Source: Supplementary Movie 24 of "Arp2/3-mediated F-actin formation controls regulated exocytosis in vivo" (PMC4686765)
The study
The authors film regulated secretion in salivary glands dissected from third-instar Drosophila larvae and kept in culture. These glands hold large secretory granules (normally 3-8 µm across) filled with mucin-type glue proteins, which are released at the apical membrane into the gland lumen. The study tests what the actin cytoskeleton and its regulators do in this process.

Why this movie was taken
It is one of the knockdown experiments. WASp, an activator of the Arp2/3 actin nucleator, is reduced by RNAi in the salivary gland. White is Sgs3-GFP, a fluorescent secretory cargo protein; membranes and actin are not labelled. The authors use a change in a granule's GFP brightness as a sign of its fusion with the apical membrane. Single panel, a closer view of a larger field shown in the next movie. The printed clock runs from 00:00:00 to 00:08:15, read here as h:min:s (about 8 min). Scale bar 5 µm.

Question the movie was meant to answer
When WASp is reduced, what happens over time to individual secretory granules and the cargo in them?

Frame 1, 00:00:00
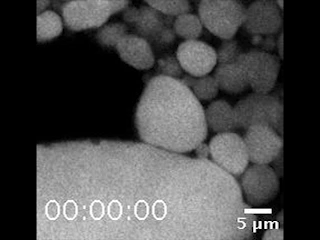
Larval salivary gland cells pack mucin-type glue proteins, including Sgs3, into large granules that dock and fuse with the apical membrane. In a normal gland, actin then assembles on the fused granule, and with myosin it is thought to stabilise the membrane and squeeze the viscous cargo into the lumen. WASp switches on Arp2/3, which nucleates branched actin, so its knockdown tests whether granules can still hold their size and empty once fused.

The cells are still loaded with Sgs3-GFP, but their granules are already uneven in size and brightness. Many dim granules, about 5-7 µm across, are crowded in the cytoplasm and are probably unfused. Several others are distinctly brighter, and one about 14 µm across exceeds the normal range; since brightness is the fusion sign here, these may already have opened apically but kept their cargo. The huge cargo-filled space beside it is the gland lumen: a wider view of the same gland shows it more than 100 µm across and bordered by several cells. The adjacent cargo-free region is almost certainly this cell's large polytene nucleus, since neighbouring cells each have a similar one. The lumen is already full of glue, so the gland has secreted before filming began. Fusion, swelling and emptying must be judged from later frames.

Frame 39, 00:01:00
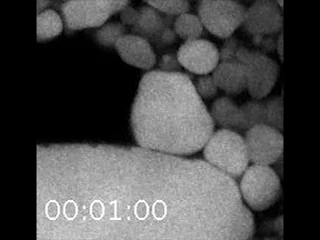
One granule beside the lumen appears to fuse during this minute. It stays dim and unchanged until 00:30, then nearly doubles in brightness by 00:35, almost matching its bright neighbours. No neighbour dims at that moment, so its GFP is probably relieved of acid quenching as a fusion pore opens to the more neutral lumen. Acid quenching of Sgs3-GFP in mature glue granules is known from other work (PMC9813115). The pore itself is not resolved.

The granule swells from about 7 to 8 µm as it brightens. Swelling at fusion also happens in normal glands (PMC10501449), so it is not by itself a WASp defect; there, actin follows within about a minute and the cargo is then expelled. By 01:00 this granule has dimmed by about a tenth without shrinking.

The oversized granule swells gradually from about 14 to 16 µm and becomes angular against its neighbours. With WASp reduced, weak actin support may let fused membranes expand as mucin hydrates or lumenal cargo flows back; the lack of dimming argues against simple dilution alone. A small granule wedged beneath it disappears by about 20 s, through fusion or movement out of the plane.

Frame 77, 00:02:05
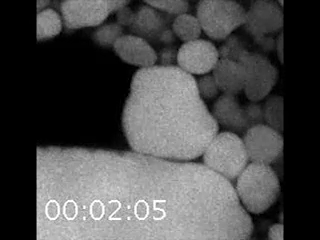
The oversized granule keeps swelling instead of emptying, from about 16 to 18 µm across, and does so steadily rather than in a jump. Its Sgs3-GFP stays about as bright, so simple water uptake would not easily explain the growth. Cargo is more likely entering, by backflow from the lumen or fusion with granules outside the plane, though a shift in the optical section could contribute. No visible neighbour merges with it. The granule bulges into the nuclear region, develops a shallow waist and presses against the lumen, whose facing edge yields slightly. With WASp low, its membrane probably lacks enough branched actin to resist expansion or to organise contraction, but actin is not visible here.

The two bright granules bordering the lumen also stay large, at about 8-9 µm. The newly fused one has not shrunk a minute and a half after fusion, but widens slightly and loses nearly a fifth of its peak brightness. Dilution as it swells could account for that dimming without any net loss of cargo. Most dim granules remain dim and probably unfused.

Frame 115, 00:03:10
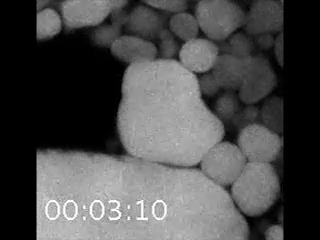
A second granule now appears to fuse, and its timing points to granule-to-granule (compound) fusion. The dim granule set back from the lumen brightens by about a quarter between 02:40 and 02:45, and in the same 5 s the bright granule wedged between the oversized one and the lumen loses about a seventh of its brightness, leaving the two nearly equal. The other bright granule it touches, on the lumen's border, does not change, so the wedged granule is the likely partner. Its brightness partly recovers within about 25 s. The two outlines stay separate and no neck is visible. Acid granule content could be reaching the fused one through a narrow pore, briefly lowering its pH while the newcomer's GFP is dequenched; partial cargo exchange could also explain it, and two coincident events cannot be excluded. The wedged granule stays about 8 µm across, so it has not collapsed, and the newcomer enlarges slightly from about 7 to 8 µm.

The oversized granule swells steadily, from about 18 to 20 µm, without clear dimming. Its waist deepens and it dents the lumen further, as expected if low WASp leaves fused membranes poorly supported against expansion. None of the fused granules followed here has emptied.

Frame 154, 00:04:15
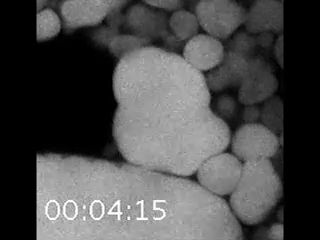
The fused granule on the lumen's border keeps enlarging instead of emptying. It stretches from about 11 to 13 µm between its neighbours, almost four minutes after it brightened, with its Sgs3-GFP now steady. Its upper end pushes against the recently brightened set-back granule and the two are about equally bright, but a faint dark crease still separates them, so close contact is better supported than a shared interior. The set-back granule does not change when they press together. The wedged granule, which dimmed as the set-back one brightened, therefore remains the likelier fusion partner, although it stays round and separate.

The oversized granule lengthens from about 20 to 24 µm, without dimming, and its waist becomes two-sided. The GFP is continuous across the waist, so this is one compartment, perhaps held by a local constraint or formed by incomplete merging out of plane. The lumen's edge retreats slightly, which fits compression or cargo backflow. With WASp low, fused membranes probably resist expansion poorly, and their cargo stays inside.

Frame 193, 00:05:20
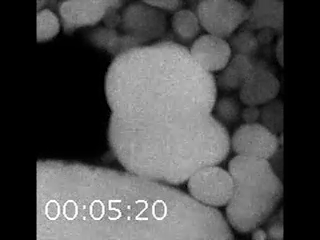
The oversized granule is still taking on volume rather than secreting, and none of the fused granules followed here has emptied. It lengthens from about 24 to 26 µm, and its lobe farther from the lumen widens from about 18 to 21 µm, pushing into the probable nucleus. Its Sgs3-GFP does not dim, while the lumen's edge withdraws by about 1 µm. Backflow of glue from the lumen through a persistent opening could explain both, but so could compression. The waist persists, so something still restrains the membrane there.

The border granule broadens against the set-back one, lengthening from about 13 to 14-15 µm, and a crease still separates them, so cargo is not seen to pool between them. The wedged granule is squeezed into an oval. A granule that has been bright since the start is now overlapped by the oversized one's expanding border and is slowly dimming. That slow change is unlike the 5-s brightness jumps at the apparent fusions, so overlap in depth fits better than fusion between them.

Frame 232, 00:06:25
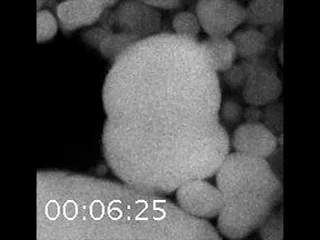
The oversized granule keeps gaining volume, and what restrains its waist appears to be giving way. It lengthens from about 26 to 30 µm while its waist widens from roughly 19 to 21 µm, slightly more than either lobe, so the two lobes are becoming one outline. This fits weak actin support, or a late stage of an earlier merger. If it is equally deep, it gained the volume of about ten normal granules without clear dimming, so one visible neighbour could not supply that growth.

The lumen's edge withdraws about 2 µm even away from the contact. Local compression alone explains this poorly; backflow or a wider change in the lumen's shape remain possible.

The bright granule overlapping the oversized one dims further and loses its sharp border by about 05:50. This favours overlap in depth, although pore formation or cargo mixing remains possible. The elongated border granule beside the wedged one broadens to about 17 by 12 µm, still creased against the set-back granule. None of the bright granules followed here empties.

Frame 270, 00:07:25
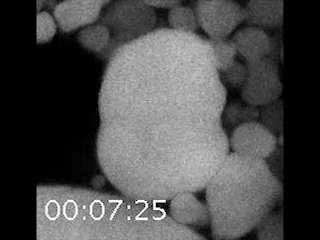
The oversized granule goes on expanding with its cargo inside, from about 30 to 33 µm long. Its waist widens from about 21 to 23 µm without dimming, and a new small bulge on its cytoplasmic side suggests a locally weak membrane, or a small granule merging there. The lumen's edge withdraws almost another 3 µm, its fastest retreat so far, which still fits backflow or a wider change in the lumen's shape.

The wedged granule shrinks in section from about 9 by 7 µm to about 5 µm between 06:35 and 07:25 and dims by about an eighth, while its elongated neighbour broadens slightly without brightening. Cargo may be passing between them, or the wedged granule may be emptying. However, one side of it turns blurred as it shrinks, and a distant dim granule beside the probable nucleus sharpens at the same time, so a shift in the optical section could explain much of this.

By 07:25 two dim granules form an hourglass without brightening. This suggests that unfused granules can merge with each other, as glue granules do during normal maturation (PMC9813115), though overlap in depth is possible.

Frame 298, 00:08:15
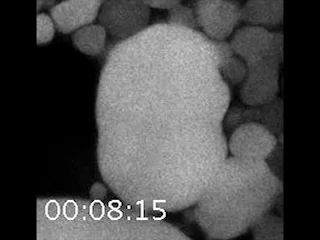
The oversized granule ends the movie still swelling, from about 33 to 35-36 µm long, without clear dimming. It is not shown to join the elongated border granule. The crease between them fades from about 07:40 and blurs into a brightness ramp by 08:15, but the border granule stays about a quarter dimmer and gains no brightness. The earlier brightness exchange between two granules took 5 s, so an open connection should show quickly; overlap in depth as the oversized granule expands over its neighbour is more likely.

The wedged granule fades quickly from about 07:40 and is gone by about 08:00. It may have emptied or merged, but a small granule beside the probable nucleus sharpens meanwhile, so it could simply have left the optical section.

The dim hourglass granules stay dim as their neck widens, which strengthens the case that unfused granules merge with each other. The lumen's edge withdraws another 2 µm or so. A wider view shows the lumen's end retreating from several cells while the gland's outer surface stays put, so whole-gland drift cannot explain it; backflow into swollen compartments or glue shifting along the lumen could.

Overall, with WASp reduced, fused granules mostly keep their cargo and enlarge, and at least one pair may have connected. Probably too little branched actin forms to restrain their membranes and support squeezing, though actin is not visible here.

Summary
Salivary gland cells package Sgs3 glue in granules that fuse with the apical membrane; actin and myosin are thought to stabilise the fused membrane and squeeze the cargo out. With WASp reduced, granules appear to fuse but mostly keep their cargo. One dim granule on the lumen's border nearly doubles in brightness at 00:35, probably because pore formation relieves acid quenching. A second, set back from the lumen, brightens at 02:45 in the same 5 s as a bright neighbour dims, which points to compound fusion. Both then hold their cargo; the first grows to about 17 by 12 µm, the second only slightly. A granule already bright and oversized at the start lengthens from about 14 to 35 µm without clear dimming; its waist deepens by 04:15, then widens after 05:20. By 08:15 it overlaps the elongated border granule, but their brightnesses stay different. One small bright granule disappears by about 08:00, through emptying, merging or leaving the optical section. The lumen's edge withdraws throughout, fastest after 05:20. Too little branched actin probably leaves fused membranes unable to resist expansion or support squeezing, but actin is unlabelled.

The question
Partly answered. With WASp reduced, individual granules still brighten as if fusing, but most that can be followed hold their Sgs3-GFP for minutes and enlarge. The frames from 00:30 to 02:05 show fusion without emptying, those around 02:45 the apparent compound fusion, and those from 00:00 to 08:15 the oversized granule's growth. In a movie of a gland without the knockdown from the same study, granules also brighten at fusion; one emptied within about a minute, while another held its cargo for about five minutes and then emptied in under half a minute. Retention for minutes is therefore not by itself abnormal; the continued swelling far beyond normal size is the stronger sign. Fusion pores and membranes are not visible, one optical plane cannot give volumes, and the vanished granule could have emptied. The oversized granule's own fusion preceded the movie. Without an actin label, the movie cannot itself show that failed actin assembly is the cause. In other work, disturbing Arp2/3 in this gland left pores that failed to expand or stabilise, and strong inhibition left granules stalled with narrow pores (PMC10501449), which fits poor release.

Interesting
First, the oversized granule gains far more volume than its visible neighbours could supply, without dimming, while the lumen's edge withdraws. A wider view shows the lumen retreating from several cells as the gland's outline stays fixed. Glue may flow back from the lumen, or granules outside the plane may merge in. The growth is clear, its source uncertain. Photoactivating Sgs3 in the lumen, with a lumenal dye and volume imaging, would test this.

Second, two dim granules form an hourglass by 07:25, and its neck widens by 08:15 without brightening. Unfused granules may merge with each other, perhaps as late maturation. Confidence is moderate because depth overlap is possible; a granule-membrane marker in three dimensions, compared with controls, would decide.

Third, at 02:45 one bright granule loses about a seventh of its brightness as its set-back neighbour gains a quarter, leaving them nearly equal; the first then partly recovers. Acid may pass through a narrow pore during compound fusion. Confidence that they connected is moderate, because the timing matches and the newcomer's other bright neighbour does not change; the mechanism is uncertain because their outlines stay separate. A pH-insensitive cargo tag alongside GFP, with a membrane marker, would separate pH change from cargo transfer.

